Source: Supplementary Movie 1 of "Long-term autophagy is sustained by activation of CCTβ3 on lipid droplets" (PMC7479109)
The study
The authors ask where the phospholipids for autophagic membranes come from in cultured mammalian cells, mainly mouse embryo fibroblasts (MEFs), and study phosphatidylcholine synthesis, its enzyme isoforms and lipid droplets during short and prolonged starvation.

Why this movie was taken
It is part of the live imaging of autophagy markers and lipid droplets in long-starved cells. It shows a small, enlarged region of living MEFs expressing GFP-DFCP1 and starved for 8 h in amino acid-free, serum-free medium (EBSS). Green is GFP-DFCP1, a marker of omegasomes (the membrane sites linked to autophagosome formation); magenta is lipid droplets, stained with a lipid dye (probably LipidTox Red; the dye is not stated for this movie). Single panel, 38 frames. The methods state one image every 30 s for live imaging; no clock or scale bar is visible in the frames supplied, so the total duration and scale are unconfirmed.

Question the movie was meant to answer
How does the GFP-DFCP1 signal behave over time in long-starved cells, and how is it positioned relative to lipid droplets?

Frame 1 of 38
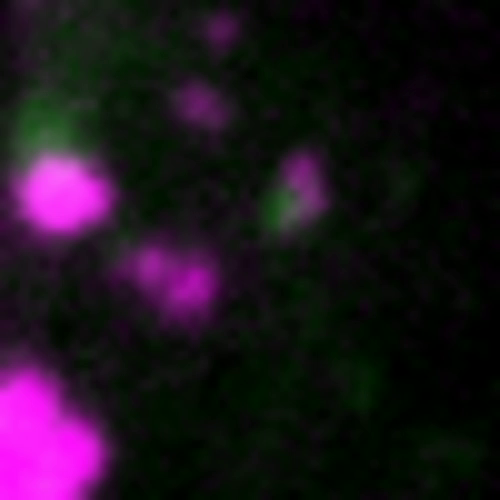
After 8 h without amino acids or serum, this fibroblast is running sustained autophagy, a state in which it breaks down its own contents and must keep supplying lipid for new autophagosome membrane. DFCP1 binds PI3P, the lipid made by the VPS34 kinase at autophagy initiation sites, and also associates with ER membrane. In short starvation, it typically gathers into omegasomes, which appear and collapse within minutes as autophagosomes form. Lipid droplets store neutral lipid, mainly triglyceride, inside a phospholipid monolayer; in starved MEFs they are known to take up fatty acids released by autophagy, and DFCP1 can itself bind droplets. The movie tests whether omegasomes still turn over this late, and whether they form beside droplets.

At the start, the cell holds droplets of very different lipid content, from large, strongly stained bodies, one probably a cluster, to small, weak ones. GFP-DFCP1 is concentrated in few places: a diffuse patch abuts one large droplet, and a compact spot lies against a small droplet, partly overlapping it. Other droplets have no clear DFCP1 beside them, and the remaining signal is faint. Contact is therefore selective, but at this resolution adjacency cannot prove membrane contact, and one frame cannot separate a forming omegasome from DFCP1 stably bound to a droplet.

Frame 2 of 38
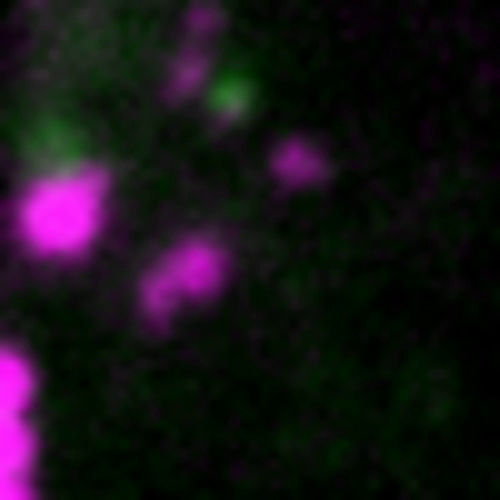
DFCP1 behaves in two ways over this interval, nominally 30 s. The diffuse patch stays on the same side of its large droplet as that droplet shifts slightly, so the two probably move together, through tethering or shared ER, although general cytoplasmic drift would look similar. The compact spot is gone from the small droplet, which remains. A comparable DFCP1 spot now sits beside the small droplets nearer the cell's other weakly stained ones, with faint droplet dye at its edge.

This could be loss of one omegasome and assembly of another as local PI3P changes, or one DFCP1-bearing structure moving between droplets or through the focal plane. One step cannot decide, since droplets themselves move appreciably between frames. The middle pair reorients but stays together, suggesting attached neighbours without showing fusion. The largest body now shows separate lobes, supporting the earlier reading of a cluster.

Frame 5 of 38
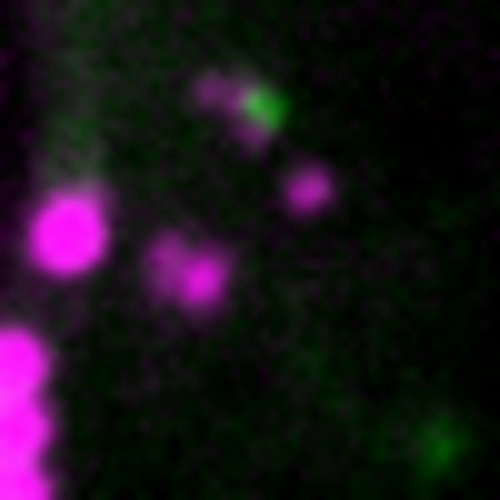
DFCP1 gathers at two sites and thins out at a third, so its membrane pool is still being redistributed after 8 h of starvation. The compact spot beside the small droplets persists through this interval, nominally 90 s, and strengthens. It travels with the weak droplet at its edge, while a neighbouring small droplet closes in until their signals nearly join. This shared movement favours attachment over chance passage, though it fits either an omegasome tethered to a droplet or DFCP1 on the droplet surface.

A second focus builds from near background, well away from any visibly stained droplet. It may be a new omegasome forming as PI3P rises on nearby ER, though entry into focus could look similar. If real, assembly does not require a detectable droplet alongside.

The diffuse patch beside the large droplet spreads and fades while that droplet stays, which weakens my earlier suggestion of stable tethering there. The middle pair pivots but remains together.

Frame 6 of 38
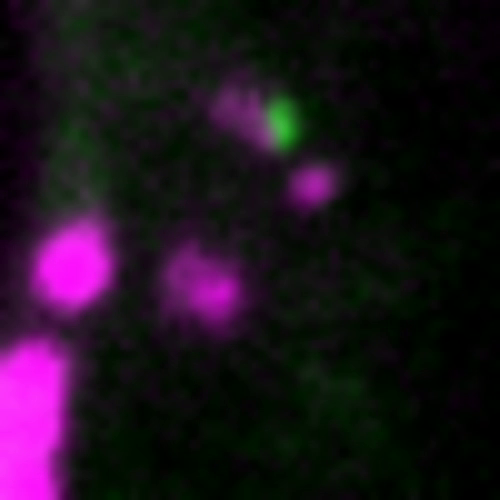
The DFCP1 site beside the small droplets outlasts the droplet-free one, so the two foci differ in stability over this nominal 30 s. The droplet-associated focus stays compact and bright, now slightly elongated along the flank of the weak droplets as it moves with them. The single small droplet nearby barely shifts, so uniform drift of the whole field cannot explain this shared motion, which strengthens the case for attachment. DFCP1 stays on one side instead of ringing the droplets, as an omegasome on adjoining ER might, although a patch on a droplet surface remains possible.

The isolated focus is no longer detectable. Omegasomes usually last minutes, so such brief visibility weakens my suggestion that a new one was assembling; it may have aborted or left the focal plane.

The large droplet moves toward the cluster without visibly joining it. Faint DFCP1 still reaches its trailing side, leaving the question of tethering there open.

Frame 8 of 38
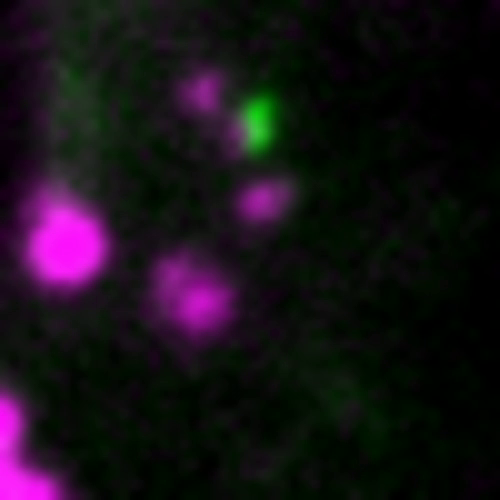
The DFCP1 site stays with one particular droplet while another neighbour leaves, so the association outlasts local crowding. The weak droplets beside it resolve into separate bodies: one moves clearly away, while a faint one remains against the DFCP1 flank as both shift. The single small droplet comes close midway, then a gap reopens with no sign of fusion or DFCP1 transfer. Part of this motion is shared by nearby droplets, so local drift contributes.

DFCP1 briefly curves around the retained droplet, then lengthens along it. This could be a partly resolved omegasome ring on adjoining ER, or a patch on the droplet's monolayer; the shape alone cannot decide. The site's total DFCP1 signal has about doubled since frame 2, so it is probably growing as PI3P-rich membrane accumulates. At a nominal 3 min, if it is the same focus, its age still fits the 200–450 s reported for omegasomes in U2OS cells (PMC10329651).

The large cluster pulls away from its neighbouring large droplet, so their earlier approach was transient. Diffuse DFCP1 still reaches that droplet's far side.

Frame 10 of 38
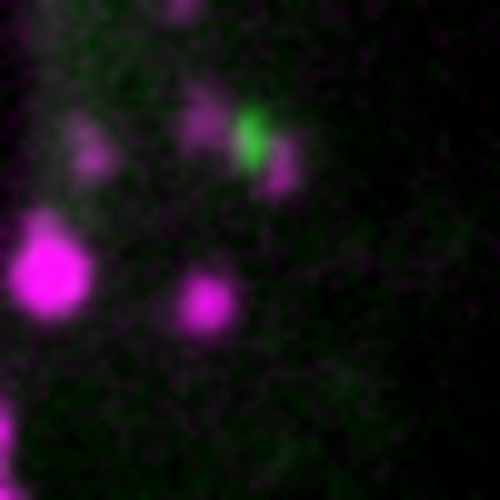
The DFCP1 site keeps growing while the droplets around it rearrange, so its growth does not depend on any one arrangement of neighbours. The single small droplet closes the gap within a nominal 30 s, meets one end of the DFCP1 focus, then lies along its flank. Most of that closing comes from DFCP1 itself, which drifts the way the large droplet does while the small droplet moves against it. Passive drift of one and independent transport of the other would explain this, as could a tether. The faint droplet retained earlier is still against the inner flank, and the weak droplet that had left lies closer behind it again, putting DFCP1 between lipid stores on both sides.

The site's peak is slightly lower, but its total DFCP1 rises by about a quarter as the band lengthens, to about two and a half times its frame 2 level. This is DFCP1 spread along a larger structure rather than loss of DFCP1, so nothing here suggests that local PI3P is falling at a nominal 4 min.

The middle pair is now one compact droplet. Its partner may have separated or left focus; without clear growth of the survivor, fusion is unsupported.

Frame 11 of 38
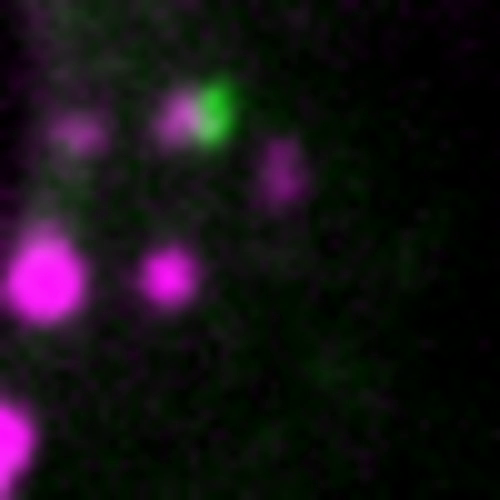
The DFCP1 site parts from one of the two droplets flanking it and closes on the other, so at least one of those contacts was temporary. Over this nominal 30 s it moves away from the droplet farther from the large lipid bodies, which stays almost in place, and its edge now overlaps the nearer droplet, whose signal merges with that of the faint body on the DFCP1 flank. Because the site moves farther than this partner, the two are not locked together rigidly. A loose tether, sliding along shared ER or a chance encounter would all fit.

The compact middle droplet shifts by a similar amount in the same direction, with no visible link to the DFCP1 site, while the large droplet hardly moves. Local cytoplasmic or ER movement can therefore carry separate structures together, so I gave shared motion too much weight as evidence of attachment.

DFCP1 remains elongated and one-sided, and its total signal does not fall, so the site shows no sign of omegasome collapse.

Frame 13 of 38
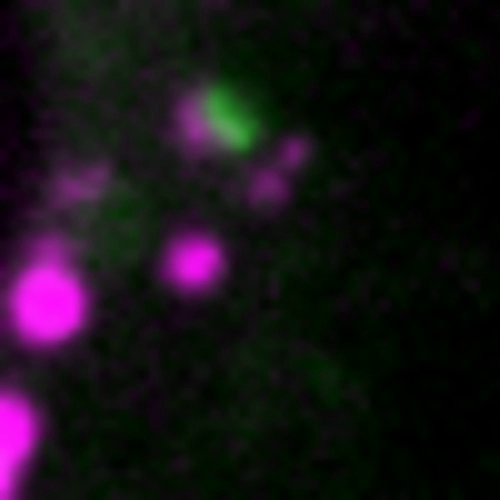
The DFCP1 site keeps one droplet on its inner flank while its own shape turns, which looks more like a flexible association than a passing encounter. Over this nominal minute the pair ends up displaced by nearly the same amount, whereas the large droplet drifts toward the cluster and the compact middle droplet swings back and forth. Shared drift explains this less well than before, so some tethering gains support. Midway the flank droplet dims and partly overlaps the band while a second weak body parts from it, so its identity is not fully secure.

DFCP1 swings to a new tilt and ends as a longer, slightly dimmer band along that flank. This may be an omegasome ring or curved ER sheet seen nearly edge-on, or a patch on the droplet. Its total signal levels off here, but at a nominal 5.5 min it is still more than twice that of frame 2, and the band is over half as long again. That is net growth, without collapse.

The outer droplet I called single now resolves into two touching bodies, so it was probably an unresolved pair, not a droplet dividing.

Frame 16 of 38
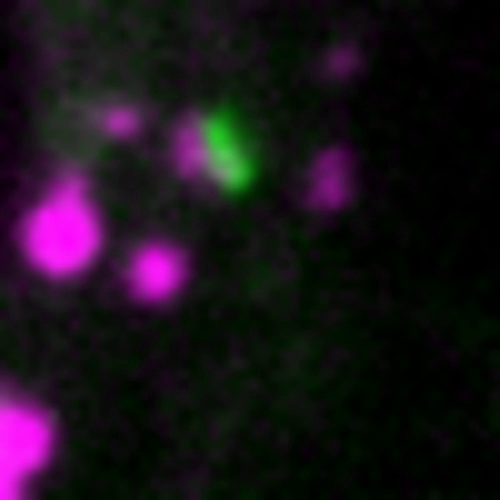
The DFCP1 site keeps its flank droplet while other neighbours move away, so this pairing now looks selective as well as flexible. Over a nominal 90 s, the outer two bodies pivot and travel clear of the site, still side by side, whereas the flank droplet stays against DFCP1. In the last step the large droplet moves quickly one way and DFCP1 with its partner moves the opposite way, ruling out whole-field drift. The outer droplets share some of the latter motion, however, so regional ER or cytoskeletal flow may still contribute.

The site resumes growing: its total DFCP1 signal rises by about a third and it ends as a longer, straighter band, a nominal 7 min since frame 2. More DFCP1-binding membrane or more PI3P would explain this. A ring or sheet turning edge-on could sharpen the band but should not raise the total, though better focus might add to it.

The large droplet carries a small dye-positive projection along, probably an attached droplet, and weak DFCP1 haze shifts the same way, modestly reviving shared ER or tethering there.

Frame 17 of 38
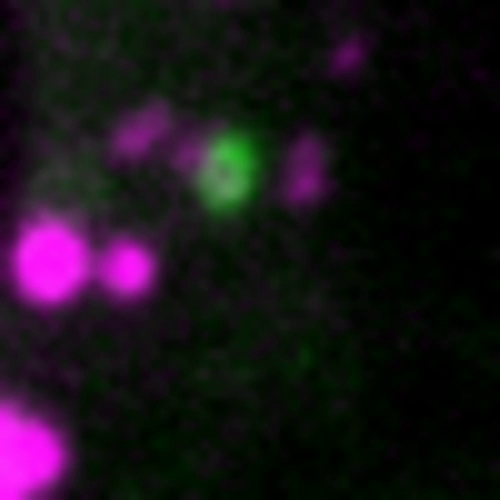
The DFCP1 site now appears as a small closed ring with a slightly dim centre, the shape expected of an omegasome, where PI3P-rich ER membrane cradles a growing autophagosome. The ring's long axis matches the length of the band it replaces, and the total DFCP1 signal is unchanged, so a ring or curved sheet turning from edge-on to more face-on explains this 30 s step better than real opening. The flank droplet, now dimmer, still lies outside the ring at its edge, which weakens my alternative of a DFCP1 patch on that droplet's surface. However, weak dye signal overlaps the ring's inner and lower part, so DFCP1 coating another small, lipid-poor droplet is not excluded. At a nominal 7.5 min since frame 2, the site has not collapsed.

The outer pair moves back toward the ring, so its departure was not final. The compact middle droplet closes on the large one until their edges nearly meet, but both remain distinct, without evidence of fusion.

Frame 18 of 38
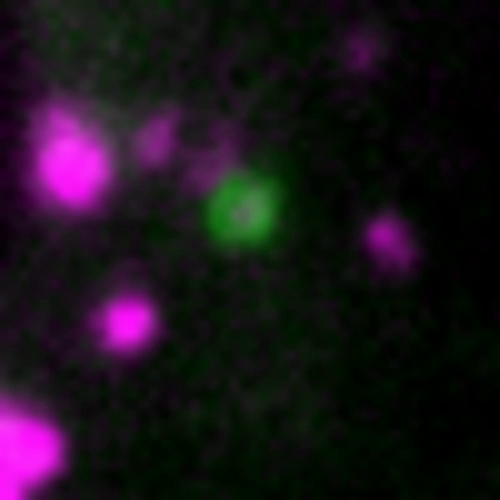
The DFCP1 site rounds from an oval into a nearly circular ring over this nominal 30 s, with its signal more evenly spread around the rim and only slightly weaker in the middle. Its long axis and total signal hardly change while its short axis widens, so a ring or cup turning further face-on fits better than an omegasome expanding in this step. Weak lipid dye now lies near the ring's centre. That dye spot is only about half as wide as the DFCP1 structure and no wider than a lone small droplet, so a close DFCP1 coat on this droplet would not make so broad a ring. A small lipid body within, above or below the omegasome fits better, and dye in enclosed membranes would look similar.

The flank droplet, fainter and more diffuse, stays at the ring's edge as both shift, whereas the outer pair moves well away, so only the inner association persists. The large and compact middle droplets separate in opposite directions, showing that their close approach did not lead to fusion. Weak DFCP1 haze remains beside the large droplet after its long move, modestly supporting an association there.

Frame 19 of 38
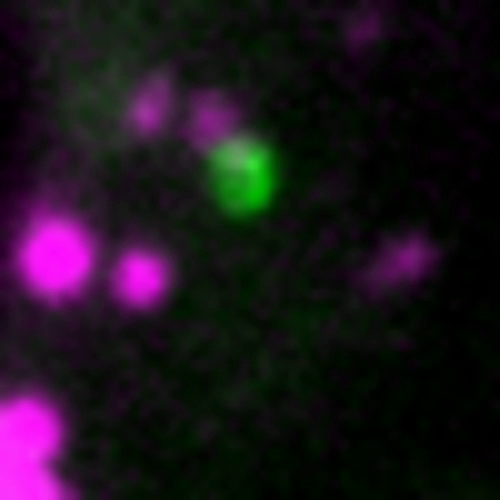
The DFCP1 ring brightens and becomes lopsided, strongest along the rim away from the large droplets, so the site is still recruiting DFCP1, tilting or coming into better focus rather than collapsing at a nominal 8.5 min since frame 2. The weak lipid dye has moved from the ring's centre to the rim facing the flank droplet. A droplet uniformly coated by DFCP1 should keep its dye central, so that alternative loses some support; a small droplet above or beside a tilting omegasome fits better, though a tilted cap on a droplet remains possible.

The flank droplet, now clearer, travels with the ring and keeps its contact. The neighbouring weak droplet and compact middle droplet move the same way, so regional flow contributes. The large droplet makes a long move the opposite way and ends beside the middle droplet, still distinct. Diffuse DFCP1 stays behind near the weak droplets, so I gave too much weight to its association with the large droplet.

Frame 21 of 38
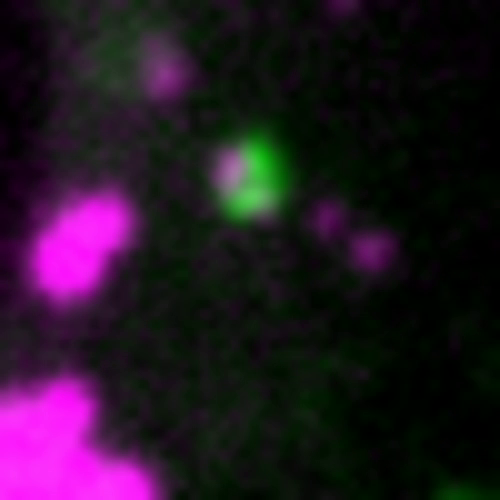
The DFCP1 site turns and reshapes while still gaining signal, going from a ring to a bright bent band, then to a crescent cradling a lipid body. In the band view, DFCP1 lies between the flank droplet and a second weak dye patch on its opposite edge; a nominal 30 s later, the flank droplet, if it is the same one, sits in the crescent's open side and the second patch stays at its far edge. A cup or ring rotating between two small lipid bodies fits this better than one uniformly coated droplet, though DFCP1 caps on either droplet would look similar. At a nominal 9.5 min since frame 2, total DFCP1 is about four times its starting level. Omegasomes in starved U2OS cells complete their whole cycle in 200–450 s (PMC10329651), so by that comparison this one is still building at an age when most would be gone.

The large and middle droplets meet and then share one outline, but two lobes persist, so this shows close contact, not fusion. The outer pair swings back toward the site, while faint DFCP1 haze stays beside the other weak droplet.

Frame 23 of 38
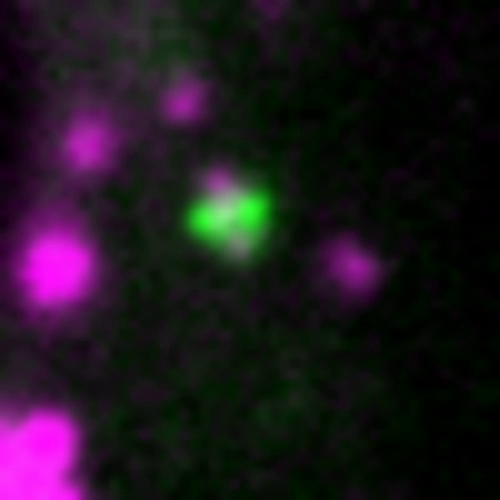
The DFCP1 site keeps both lipid bodies at its edges as it turns and moves toward the large cluster, so this three-part association now looks more stable than chance crowding. The crescent straightens into a tilted band between them, then broadens into two bright lobes joined by a zone where DFCP1 and lipid dye overlap. A ring or cup rotating over lipid could look like this, as could DFCP1 caps on closely packed droplets. Rotation alone would not raise the total, yet total DFCP1 climbs by nearly a third, to about five times its frame 2 level at a nominal 10.5 min. The site is therefore probably still enlarging its PI3P-rich membrane, or loading more DFCP1 onto it.

A weaker DFCP1 focus, far from any visible droplet, comes in from the region's edge midway and is gone by the end; collapse, movement or loss of focus could explain this. Droplet-free foci again prove briefer.

The large and middle droplets separate cleanly, confirming contact without fusion, while the outer pair draws together into one unresolved body.

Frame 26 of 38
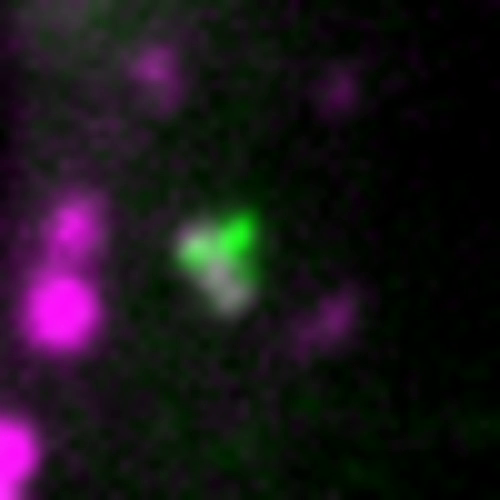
The DFCP1 site takes on a mixed character: one lobe stays almost free of lipid dye, while elsewhere DFCP1 and dye increasingly coincide. The two lipid bodies no longer sit on opposite sides. Over a nominal 90 s dye spreads along the inner and lower flank, leaving a bright DFCP1 lobe opposite, then a V of two lobes above an overlapping lipid body. DFCP1 on small droplets gains support from this overlap, but the dye-poor lobe suggests some DFCP1 remains on adjoining membrane, perhaps ER. A tilted omegasome above or below droplets would look similar.

The inner lobe dims and then partly recovers while the outer persists, and total DFCP1 hardly changes, so turning is at least as likely as DFCP1 moving between lobes. A nominal 12 min since frame 2, the site has stopped growing quickly but has lost nothing. Its net shift resembles that of the large droplet and outer pair, so regional flow probably carries all three. The outer pair briefly separates, confirming its earlier merging was not fusion. The middle droplet contacts the large one again but stays a distinct lobe, and a weak droplet newly entering the region gathers no visible DFCP1.

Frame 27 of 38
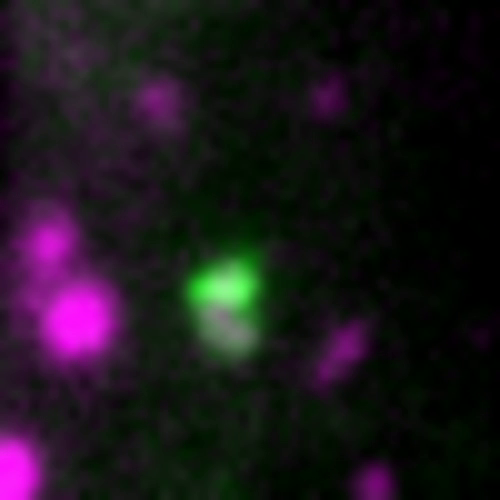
The DFCP1 site gathers its two lobes into one broad cap over a small lipid body, and weaker DFCP1 now extends around that body's flanks and far end. Lipid dye lies within the cap's centre as well, while its edges stay dye-poor. DFCP1 unevenly covering two touching, lipid-poor droplets gains support, but a tilted omegasome cradling one body and overlying another would look much the same. Because the lobes evened out within a nominal 30 s, rotation is the likelier cause of their changing balance. At a nominal 12.5 min since frame 2, total DFCP1 is between five and six times its starting level, so the site still has not collapsed.

Cap and lipid body move together, and the outer pair and a distant weak droplet travel the same way but somewhat less far, so regional flow explains most of this shift. The middle droplet draws back from the large one, leaving only hazy dye between them, which again argues against fusion. Another droplet entering the region carries no visible DFCP1, so the association remains selective.

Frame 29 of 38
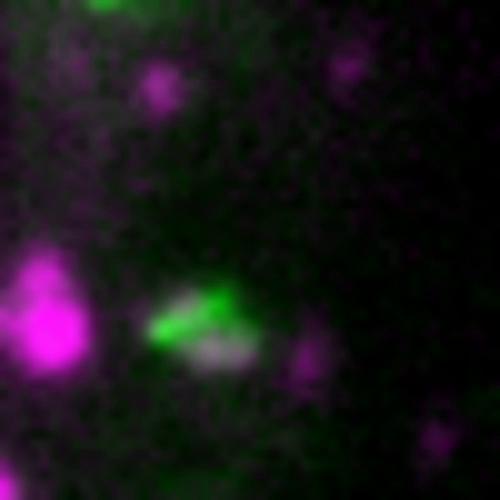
The DFCP1 site turns from a cap into an arch around a dye-containing centre, then within a nominal 30 s into a slanted band with lipid on both faces. The same sandwich appeared around frames 21 to 23, so one durable assembly of DFCP1 membrane and two small lipid bodies is probably rotating. A ring or cup seen first obliquely, then edge-on, explains the bright part of both views. The inner lipid body has little DFCP1 on its outer face, but a dimmer DFCP1 layer, about half as strong as the band, still covers the lower one. DFCP1 on that droplet's surface, or membrane from a tilted cup lying over it, both remain possible. Total DFCP1 slips by about a tenth but the site stays intact at a nominal 13.5 min since frame 2.

The site shifts toward the large droplets and the outer pair follows, while the far weak droplets move differently, so any flow is regional. The middle droplet closes on the large one again, with two lobes still distinct. A separate DFCP1 signal appears at the region's margin, too incomplete to tell new assembly from entry.

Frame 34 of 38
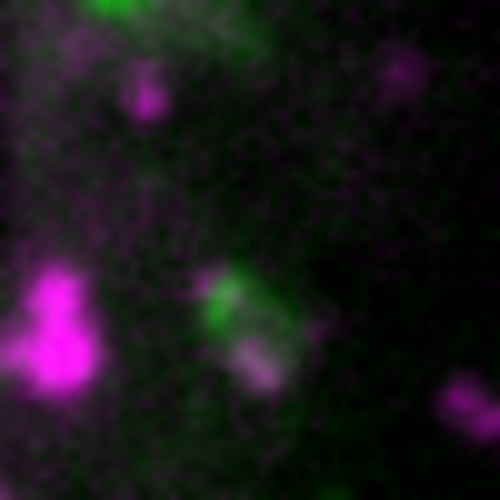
The DFCP1 site turns from an edge-on band into a broad ring with a dim centre within a nominal 30 s, then loses signal unevenly as it lengthens into an oval. By the end DFCP1 is strongest at one end and faint along the far rim. Its total signal falls by about 40% over this nominal 2.5 min, so DFCP1 is lost and not merely spread over more membrane; falling PI3P is a likely cause. Omegasomes in U2OS cells end by constricting (PMC10329651), whereas this one gets longer as it fades, so it is not a typical late omegasome. Tilt or defocus could contribute, but general bleaching is unlikely because cytoplasmic DFCP1 haze and the DFCP1 patch at the region's margin stay bright. At a nominal 16 min since frame 2, this is the first sustained dimming.

One lipid body stays on the rim throughout, and a small weak droplet approaches and then holds the opposite end, while the outer droplets travel well away. This favours local attachment at the rim, not DFCP1 coating one droplet. A droplet-free focus appears near the region's edge and is last seen on the border, so it may simply have moved out of view. The large and middle droplets remain pressed together as two lobes, unfused.

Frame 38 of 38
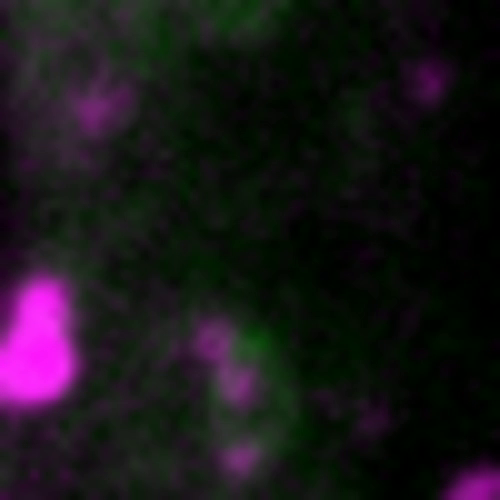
The DFCP1 site is losing its concentrated pool: the bright end fades stepwise over this nominal 2 min while the ring lengthens, leaving a faint arc along one side. Total DFCP1 halves again, back to about its frame 2 level, so DFCP1 is leaving and spreading over more membrane cannot be the whole cause. Falling PI3P would explain the release, as at the end of an omegasome, yet the structure lengthens where omegasomes usually constrict. The small lipid bodies keep their brightness, so simple defocus of the whole site is less likely. The patch at the region's margin also fades and leaves, but the cytoplasmic haze holds steady, which argues against general bleaching.

The lipid body on the rim resolves into two that move apart along the ring. It was probably an unresolved pair, though division is possible. With the small droplet at the bright end, three bodies now line one side while DFCP1 arcs along the other, supporting membrane beside several droplets over a uniform droplet coat. The outer pair leaves; the large and middle droplets stay pressed together as two lobes.

At a nominal 18 min since frame 2, the site is long-lived and droplet-associated, but its fate and any lipid transfer remain unseen.

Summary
In this fibroblast, starved for 8 h, DFCP1 still concentrates at discrete membrane sites, where PI3P presumably marks omegasomes that can build autophagosomes. Lipid droplets nearby may store or supply fatty acids for that membrane; this movie does not track lipid flow. Times assume 30 s per frame. At 0 min, DFCP1 forms a diffuse patch by a large droplet and a compact spot on a small one. From about 0.5 min, one site, probably the same throughout, persists beside small, weakly stained droplets and grows: its total DFCP1 signal rises between five- and sixfold by about 13 min, while the band lengthens (4.5 min), appears as a ring (8 min) and becomes two lobes partly overlapping lipid dye (12.5 min). Rotation probably explains many of the shape changes, but not the growth. Some neighbours leave, but usually at least one lipid body stays against it. From about 14 min the site loses roughly 70% of its DFCP1 as it lengthens, leaving a faint arc beside three lipid bodies at 18.5 min. Droplet-free foci are seen only briefly, two of them at the region's edge. The large and middle droplets touch repeatedly and end pressed together, still two lobes.

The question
The movie answers partly. The main DFCP1 signal is long-lived, about 18 min if it is one structure, with a growth phase of about 12 min and then a decline (frames 2–38). Omegasomes in starved U2OS cells last 200–450 s (PMC10329651), but cell type and expression level differ. The signal lies mostly beside small droplets rather than evenly coating them: frame 10 shows DFCP1 between droplets, frame 18 a ring about twice as wide as the lipid spot inside it, frame 38 an arc opposite three lipid bodies. Frames 26 and 29 show real overlap, so DFCP1 on droplet surfaces remains possible. Many droplets lack clear DFCP1. One region, without a short-starvation comparison or an autophagosome marker, cannot show that long starvation causes this persistence, prove membrane contact or reveal lipid transfer.

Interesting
First, the DFCP1 structure is longest when it is dimmest (about 1.7 times the length of the first ring; frames 17, 34, 38), whereas omegasomes usually constrict as they end. DFCP1 is truly lost, since the total falls while cytoplasmic haze does not. I am fairly sure of the loss and enlargement, unsure of the cause: PI3P may fall while membrane expands, or constriction may fail; tilt and focus may contribute. Volumetric imaging with LC3 and a PI3P probe, plus acute VPS34 inhibition, would separate these.

Second, the lasting site pairs with small, weakly stained droplets, not the large ones. Small droplets may offer a distinct surface or be tethered through ER. Confidence is low, from one site. Scoring contacts by droplet size across many cells against randomized positions, then correlative electron tomography, would test it.

Third, the large and middle droplets meet and part repeatedly without visible fusion, which suggests reversible tethering or confinement. I am confident of separation early (frames 17–23), less so of the cause. Microtubule disruption and a droplet-surface marker would help.

